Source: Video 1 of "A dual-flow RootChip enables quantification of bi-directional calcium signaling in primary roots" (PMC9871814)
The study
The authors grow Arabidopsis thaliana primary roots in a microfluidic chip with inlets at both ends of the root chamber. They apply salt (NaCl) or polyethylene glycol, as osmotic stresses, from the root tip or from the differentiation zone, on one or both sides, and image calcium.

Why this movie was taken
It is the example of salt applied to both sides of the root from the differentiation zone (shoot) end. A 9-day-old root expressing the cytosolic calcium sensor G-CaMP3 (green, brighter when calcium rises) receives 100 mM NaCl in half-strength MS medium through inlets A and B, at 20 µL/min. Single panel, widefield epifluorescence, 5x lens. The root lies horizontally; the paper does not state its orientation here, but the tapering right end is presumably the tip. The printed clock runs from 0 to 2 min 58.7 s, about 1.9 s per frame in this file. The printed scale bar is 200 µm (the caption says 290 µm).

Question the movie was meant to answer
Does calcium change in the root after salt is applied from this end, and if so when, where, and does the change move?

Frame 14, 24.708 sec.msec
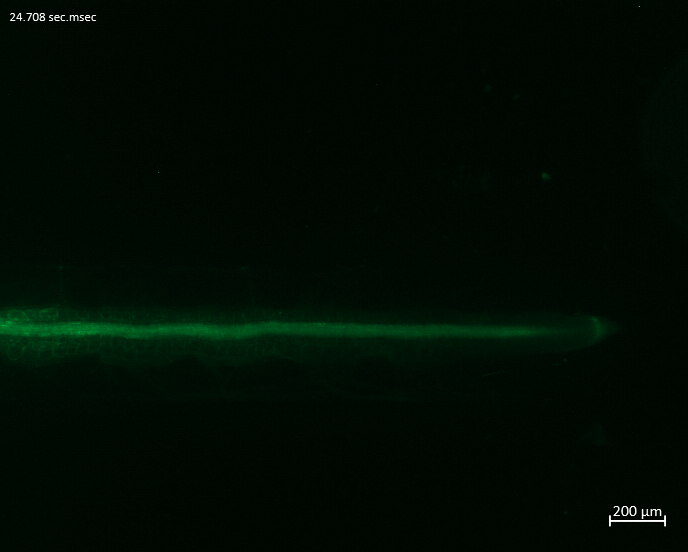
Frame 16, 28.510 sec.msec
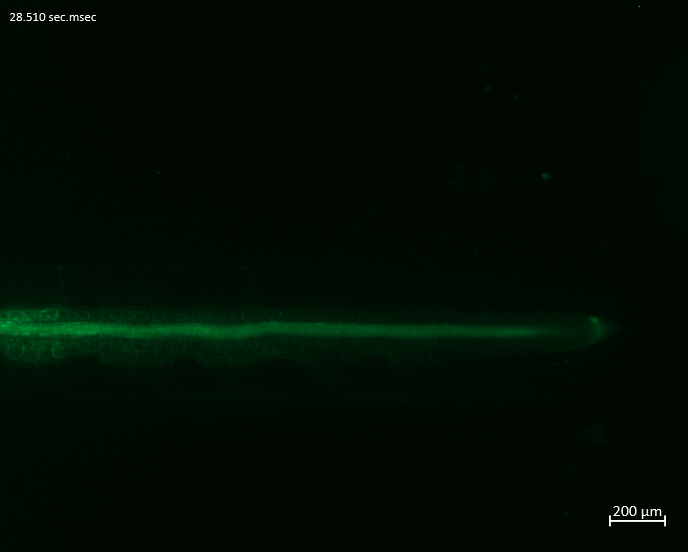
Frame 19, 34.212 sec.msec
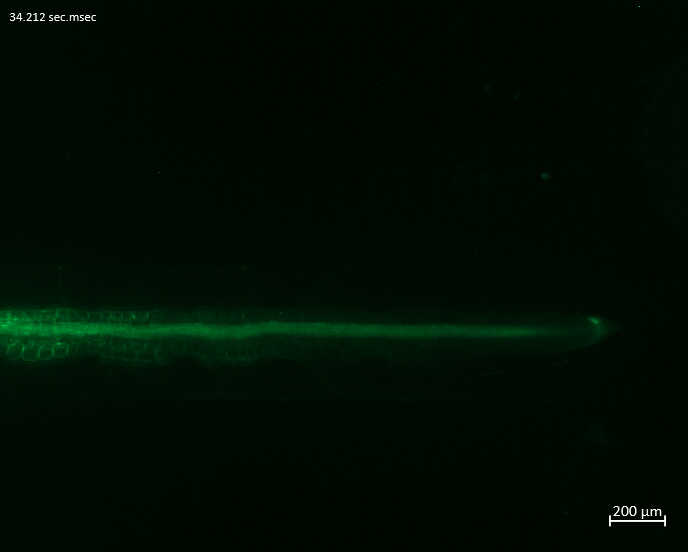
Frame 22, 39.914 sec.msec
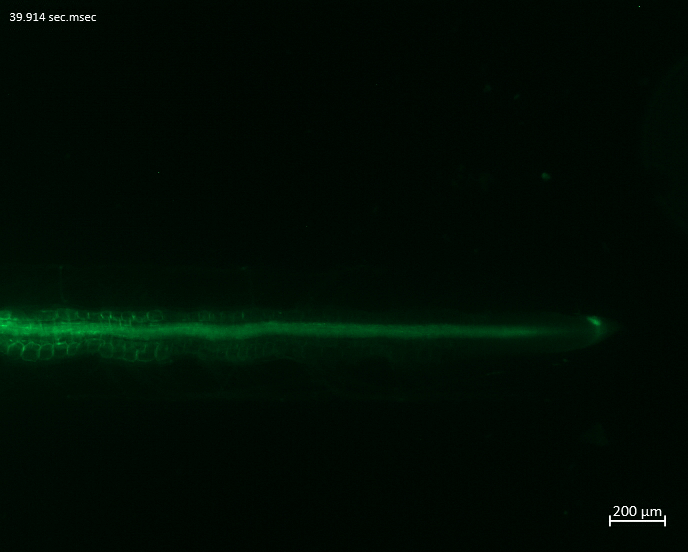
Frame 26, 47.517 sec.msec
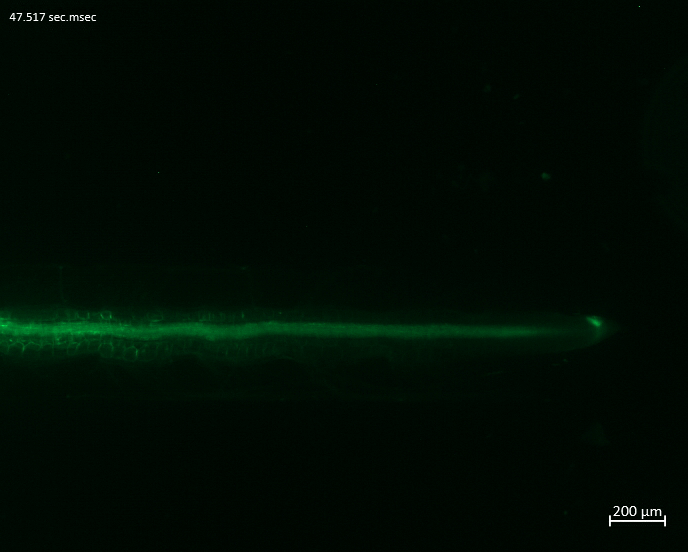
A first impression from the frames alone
The two sides of the cap raise calcium one after the other, about 97 s apart, as near mirror images. Seen: the cap signal starts at one outer edge at about 23 s, moves toward the axis and returns near rest by about 1:45. A spot then appears at the opposite edge at about 2:00, steepens from about 2:13 and also moves inward. No outer-cell front links either event to the shootward zone. Established: 100 mM NaCl raises cytosolic calcium in roots. Inference: either salt reached the two sides of the tip at very different times although both inlets were running, or the second side was refractory or signalled by the first. A true lateral asymmetry at the cap could matter for bending away from salt. The simplest explanation is unequal flow, and the frames carry no tracer.

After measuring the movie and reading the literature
Root cap's two sides respond to salt separately
In one root given salt on both sides, calcium rose and faded at one side of the root cap, and about 97 seconds after it began the other side rose, although both flanks further up the root had reacted together; the cause is untested.

The test that would decide the cause, a dye in the salt imaged at the cap, was not filmed. What follows separates what is seen in one root from what is inferred.

Seen: the cap gives two calcium rises. The first starts at the upper outer edge at 23-27 s, peaks threefold at 55 s and is near rest by 114 s. The lower edge stays at rest until about two minutes, starts at 123.5 s and peaks threefold at 160 s. Both begin at the rim and move inward at about 1-1.4 um/s. Noise, saturation, drift and repeated frames do not explain them. The second has a slow foot and its decay is not filmed, so 'mirror image' is partly right. The quiet gap is only about 10-15 s.

The simplest idea was unequal flow. The flanks further up rose within 4 s of each other in 6 of 6 bins, and the authors calculate that solution fills the channel in under 2 s. One inlet 97 s late is therefore disfavoured. A hold-up at one side of the tip remains possible, but is inference.

Other movies are mixed. Of two movies with salt on both sides, only the main one shows separate events; in V3 the upper side leads by about 13 s and the response sweeps across the cap. In two movies with salt on top only, the upper side leads, in V5 by just two frames. No movie opened had salt only below, so delivery cannot be told from a bias of the rig or root. In V7 the lower side rose late, nominally in control medium, which counts towards a tissue delay. Medium alone was flat in one root.

I favour two local edge responses timed by local arrival (about 45%), over a tissue delay or signal between sides (about 30%) and a second pulse (about 15%). Against my reading stand the simultaneous flanks, the late lower rise in V7, a stele spot lighting together with the second cap event, and a second wave on both flanks at 84-101 s, though the upper cap did not fire again.

Fig. 4A of the source paper shows both spots and two tip episodes, with the sides summed in its kymograph. The text read mentions only a systemic tip increase, and already reports one-sided cap responses to one-sided salt. Some supplements, including Supplementary Fig. 5, stayed unopened. What is left as new is small: the two cap sides responding in turn under two-sided salt, once.

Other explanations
1. Tissue-set delay or signalling from the first side: both edges see salt together, the lower is slow, inhibited or triggered. About 30%. For: flanks simultaneous; in V7 the lower sector, nominally in control medium, rises again after about 140 s (about 1.23 to 1.48, read from the plot; spot); in V3 the response sweeps across the cap; the quiet gap in the main movie is only about 10-15 s, so a faint relay below detection is possible. Against: the first front fades to near nothing at the axis (half-rise about 63 s there) and the lower event starts about 60 s later at the outer rim, not at the axis.
2. A second bolus or pump change at about 85-100 s. About 15%. For: both flanks show a second wave in all 6 bins, half-rise 84-101 s. Against: the upper cap edge does not fire again (at most 1.12) and the lower cap half-rises about 40-55 s after the flanks; refractoriness must be added.
3. Touch, flow or bending. About 7%. For: something faint touches the upper edge near x 578. Against: it is there from frame 1; outline shifts are about 1 px and not locked to onset; V9 flat.
4. Drift, saturation, splice or other artefact: under 3%.

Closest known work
Nearest opened: PMC9871814 (source). Same sensor, salt and chip; reports a one-sided cap response to one-sided tip salt, and a transverse wave after one-sided differentiation-zone salt. Left as new: under two-sided salt, the two cap sides responding in turn, about 97 s apart, in one root; visible in Fig. 4A but not described in the text read. It cites Ast et al. 2017 (not opened; salt at the tip raises calcium in defined root cap cells at 4 s, then lateral root cap, epidermis and cortex within 39 s) and Stanley et al. 2018 (not opened; transverse wave 14.1 um/s).
PMC7503278 (opened, passages): cell-type GCaMP3; columella transients about 12 min after NaCl. Same: cap calcium to salt. Differs: far later; no side comparison in passages read.
PMC10917740 and PMC5047658 (search openings only): halotropism and asymmetric auxin, not calcium.

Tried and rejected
Late inlet as the sole cause: disfavoured by simultaneous flanks. Saturation, repeats, drift: rejected. V2 PEG as a second example: a max-projection hints at late edges, but side averages stay within about 0.85-1.04 and drift, so not counted. Outer-cell front to the cap: none, in kymographs that do show the shootward waves. My own earlier draft overstated the quiet gap between events (about 40 s); the values give about 10-15 s. V7 upper onset could not be scored because the rise begins inside the baseline window, so only half-rise is used. Scale: channel walls 128 px apart against a stated 500 um, about 3.9 um/px, nearer the printed 200 um bar than the captioned 290 um. First crop missed the tip; first script failed.

